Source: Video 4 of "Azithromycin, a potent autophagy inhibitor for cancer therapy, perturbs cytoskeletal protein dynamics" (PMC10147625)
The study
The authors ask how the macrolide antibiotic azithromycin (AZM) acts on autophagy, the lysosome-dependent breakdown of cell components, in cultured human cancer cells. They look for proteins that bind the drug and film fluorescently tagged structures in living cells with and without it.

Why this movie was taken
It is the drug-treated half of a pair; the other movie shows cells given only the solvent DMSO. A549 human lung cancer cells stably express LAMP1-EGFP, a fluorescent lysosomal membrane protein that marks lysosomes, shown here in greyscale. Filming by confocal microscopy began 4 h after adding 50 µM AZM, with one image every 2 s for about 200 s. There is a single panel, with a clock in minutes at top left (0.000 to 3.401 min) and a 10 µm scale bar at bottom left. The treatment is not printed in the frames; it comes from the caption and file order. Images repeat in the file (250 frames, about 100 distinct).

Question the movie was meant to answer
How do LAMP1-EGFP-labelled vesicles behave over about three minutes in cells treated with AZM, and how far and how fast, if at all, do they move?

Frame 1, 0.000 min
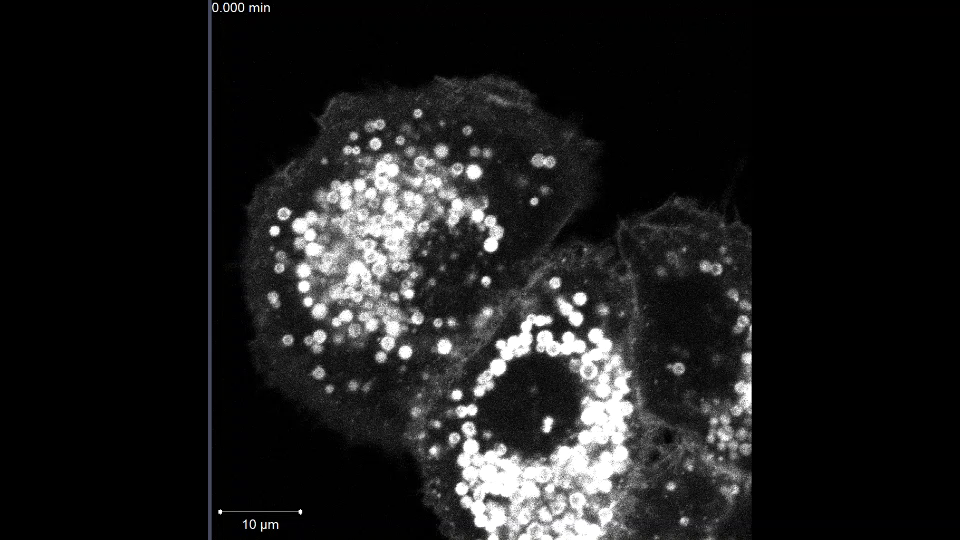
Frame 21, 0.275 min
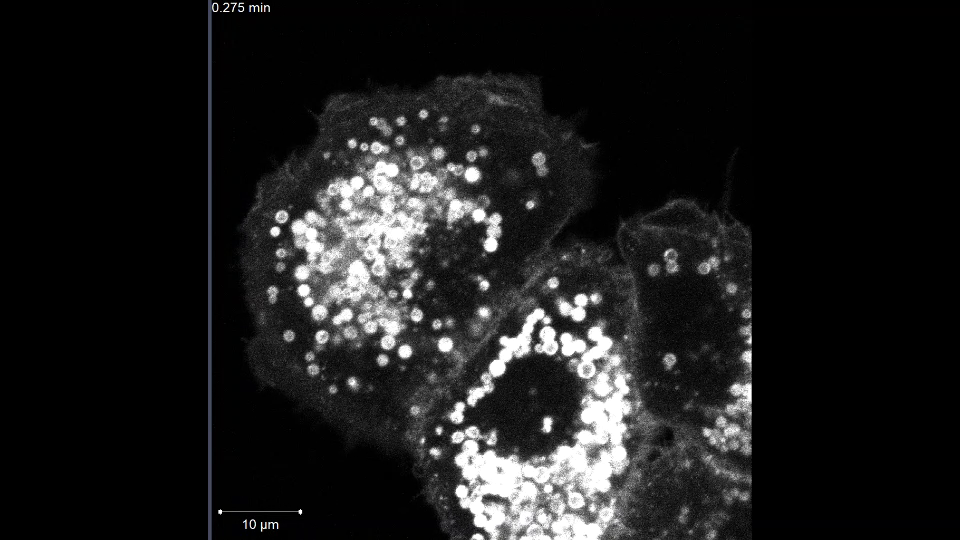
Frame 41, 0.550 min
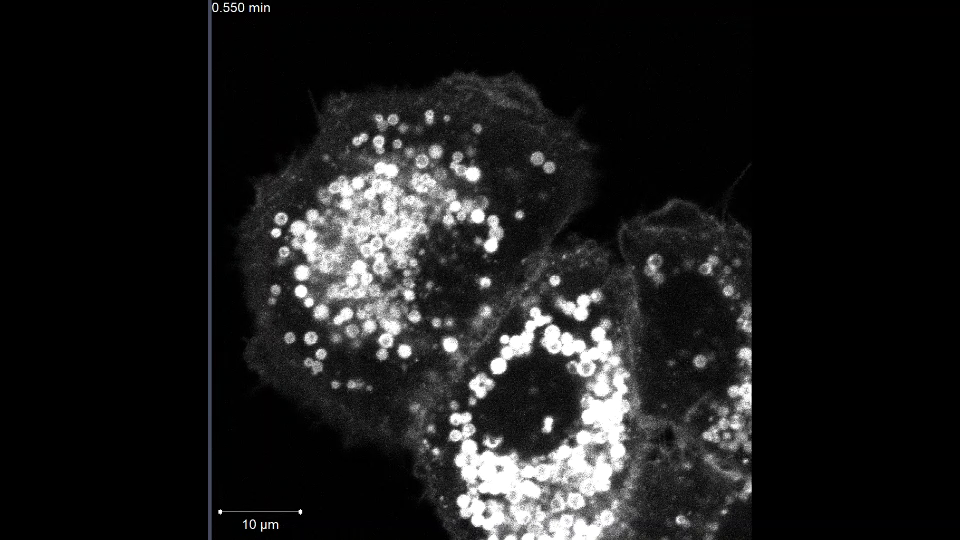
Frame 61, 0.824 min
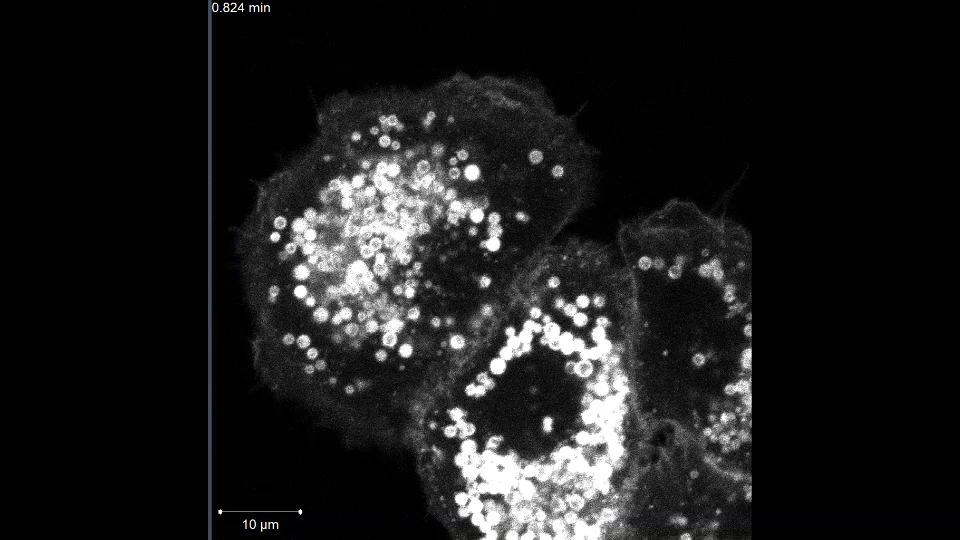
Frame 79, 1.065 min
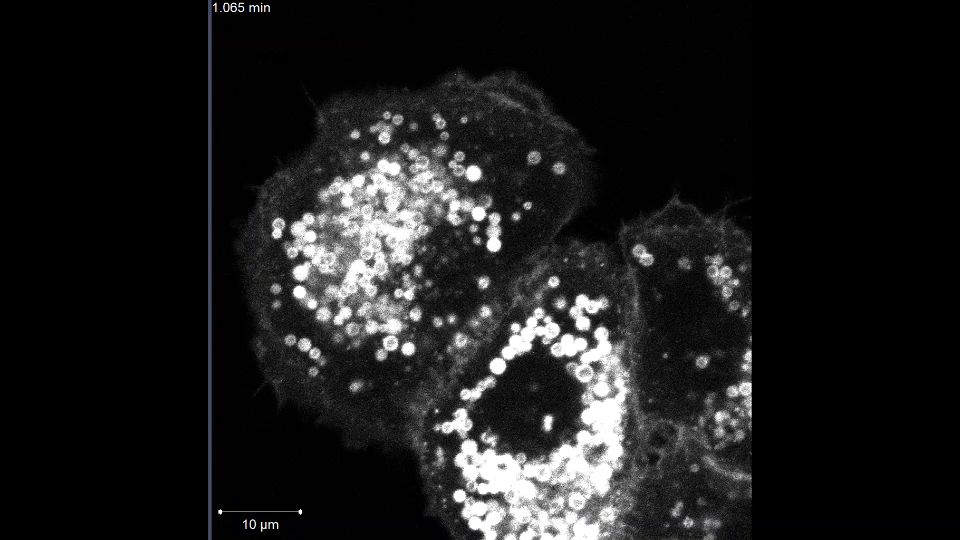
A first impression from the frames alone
Isolated lysosomes in open cytoplasm also stay put, so crowding cannot be the whole explanation. The single lysosome near the middle-cell border sits at almost the same position in the first and last frames, with no close large neighbour. A lone vesicle at the far periphery keeps its place for much of the movie. The two near the ruffled edge separate early, then change little for more than a minute. The notes invoke crowding repeatedly, but these organelles have room. Better candidates are lost motor recruitment, loss of lysosomal mobility factors such as Arl8/BORC, or tethering to ER, actin or static microtubules. Normal cells also have paused lysosomes, so the fraction and duration matter.

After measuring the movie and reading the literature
Some uncrowded lysosomes stay put, drugged or not
About half of the well-separated lysosomes we could follow in azithromycin-treated cells (48 of 98) barely move, the rest do move, and 12 of 31 in the solvent-only field are just as still, so these still lysosomes do not reveal a drug effect on motors or tethers.

Counter-evidence first: no test of motors, Arl8 or tethers is possible in these movies, and the one refutation test that can be run came out against the reader's mechanism.

The first reader saw lysosomes with room around them staying put in azithromycin (AZM) cells, and inferred that crowding cannot be the whole explanation and that lost motors or tethering are better candidates.

One of the four named vesicles really does stay put. The lysosome near the middle-cell border is a single object throughout, shifts 0.10 µm net in 204 s, and has no detected neighbour within about 3.2 µm. It is close to the nucleus the authors label in Fig. 4f, so it may be wedged beside, above or below it. The peripheral ring drifts 1.8 µm, and the ruffle pair separates and wanders.

Counting all isolated tracks, 48 of 98 are nearly still with AZM and 12 of 31 with DMSO. By 50-s windows this is 55% and 61%, with overlapping intervals. At matched size there is no AZM excess: 38% against 61% at 0.8-1.2 µm and 51% against 50% at 1.0-1.4 µm, all with wide intervals. Implanted spots show that the method separates still from moving objects in both movies, although fast ones are partly lost.

Some measurements point the other way. Without linking or size matching, isolated sites stay occupied for 51 s more often with AZM, 0.36-0.44 against 0.18-0.33. Crowded lysosomes are also stiller with AZM, 62% against 47% of windows. Many DMSO puncta are dim and some tracks look like noise. A residual drug effect is therefore not excluded.

The narrow statement that close neighbours are not needed for stillness holds, for example in that one vesicle. Whether crowding contributes is unresolved: fewer neighbours go with more motion in the upper AZM cell, but this mostly vanishes when vesicle diameter is allowed for. Larger AZM lysosomes move less, but DMSO shows a weak opposite trend, so size is a plausible and unproven part of the cause.

The source paper reports a modest drop in mean speed and no significant change in displacement in A549, without sorting by isolation. Published work already shows slower diffusion of swollen lysosomes and static lysosomes in cells without AZM. The finding is best read as ordinary pausing or confinement; its cause is untested, and the count covers three AZM cells and one DMSO field.

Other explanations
1. Motor or Arl8/BORC loss with AZM: about 10%. For: higher unlinked site occupancy; authors report mean track speed about 0.159 to 0.138 µm/s, my plot reading. Against: isolated AZM lysosomes cover up to 4.6 µm; no excess stillness at matched size. Needed staining does not exist.
2. Local pinning or tethering (nucleus, cell rim, ER): about 15% as general cause; likelier for the single vesicle (n=1). For: its place near the labelled nucleus; isolated AZM motion rises with distance from a nucleus (rho 0.31, p=0.002, n=98); SNX19-ER contacts make lysosomes static in other cells. Against: the 8 tracks within 5.5 µm of a nucleus are not significantly stiller (p=0.22); no ER label.
3. Crowding: sole cause <2%, because the still isolated vesicle has no detected neighbour within about 3.2 µm. As a contributor it is unresolved: upper-cell rho -0.31 (n=158) falls to -0.13 once diameter is allowed for, the other two cells give -0.03 and -0.01, DMSO 0.02.
4. Refilling of the single site by different vesicles: <3%; unbroken kymograph.
5. Drift or repeated frames as cause of the stillness: <2%.

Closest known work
PMC10147625 (source, opened): same movie, bulk speed down with AZM; does not separate isolated lysosomes.
PMC3908945 (opened): nearest for large lysosomes. Sucrose-swollen LAMP1 lysosomes diffuse about 2.4 times less, active velocity unchanged. Same: large lysosomes sluggish without a motor defect. Differs: sucrose, no isolation test.
PMC8316374 (opened): nearest for still lysosomes. Trajectories include confined ones, some static; SNX19-ER contacts make peripheral lysosomes static. Same: still lysosomes without AZM. Differs: tether manipulated, no AZM.
PMC12864862 (abstract opening only): perinuclear lysosomes less mobile.
Left as new: only the count of isolated lysosomes in this pair of movies, with no drug difference shown.

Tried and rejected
Crowding as a shown contributor: dropped, because the trend largely disappears when diameter is allowed for. Nearest-peak tracking merged the ruffle pair and its bright-neighbour track ends inside the cluster, so both were discarded. Fine-scale detection in AZM gave 27 isolated tracks, 26% stationary, below DMSO; probably ring-splitting (inference), but it also goes against AZM stillness. DMSO frame 69 has only a different scale-bar overlay. Some DMSO tracks look like noise, so contrast was raised. Searches for AZM or chloroquine lysosome-motility papers found nothing closer.

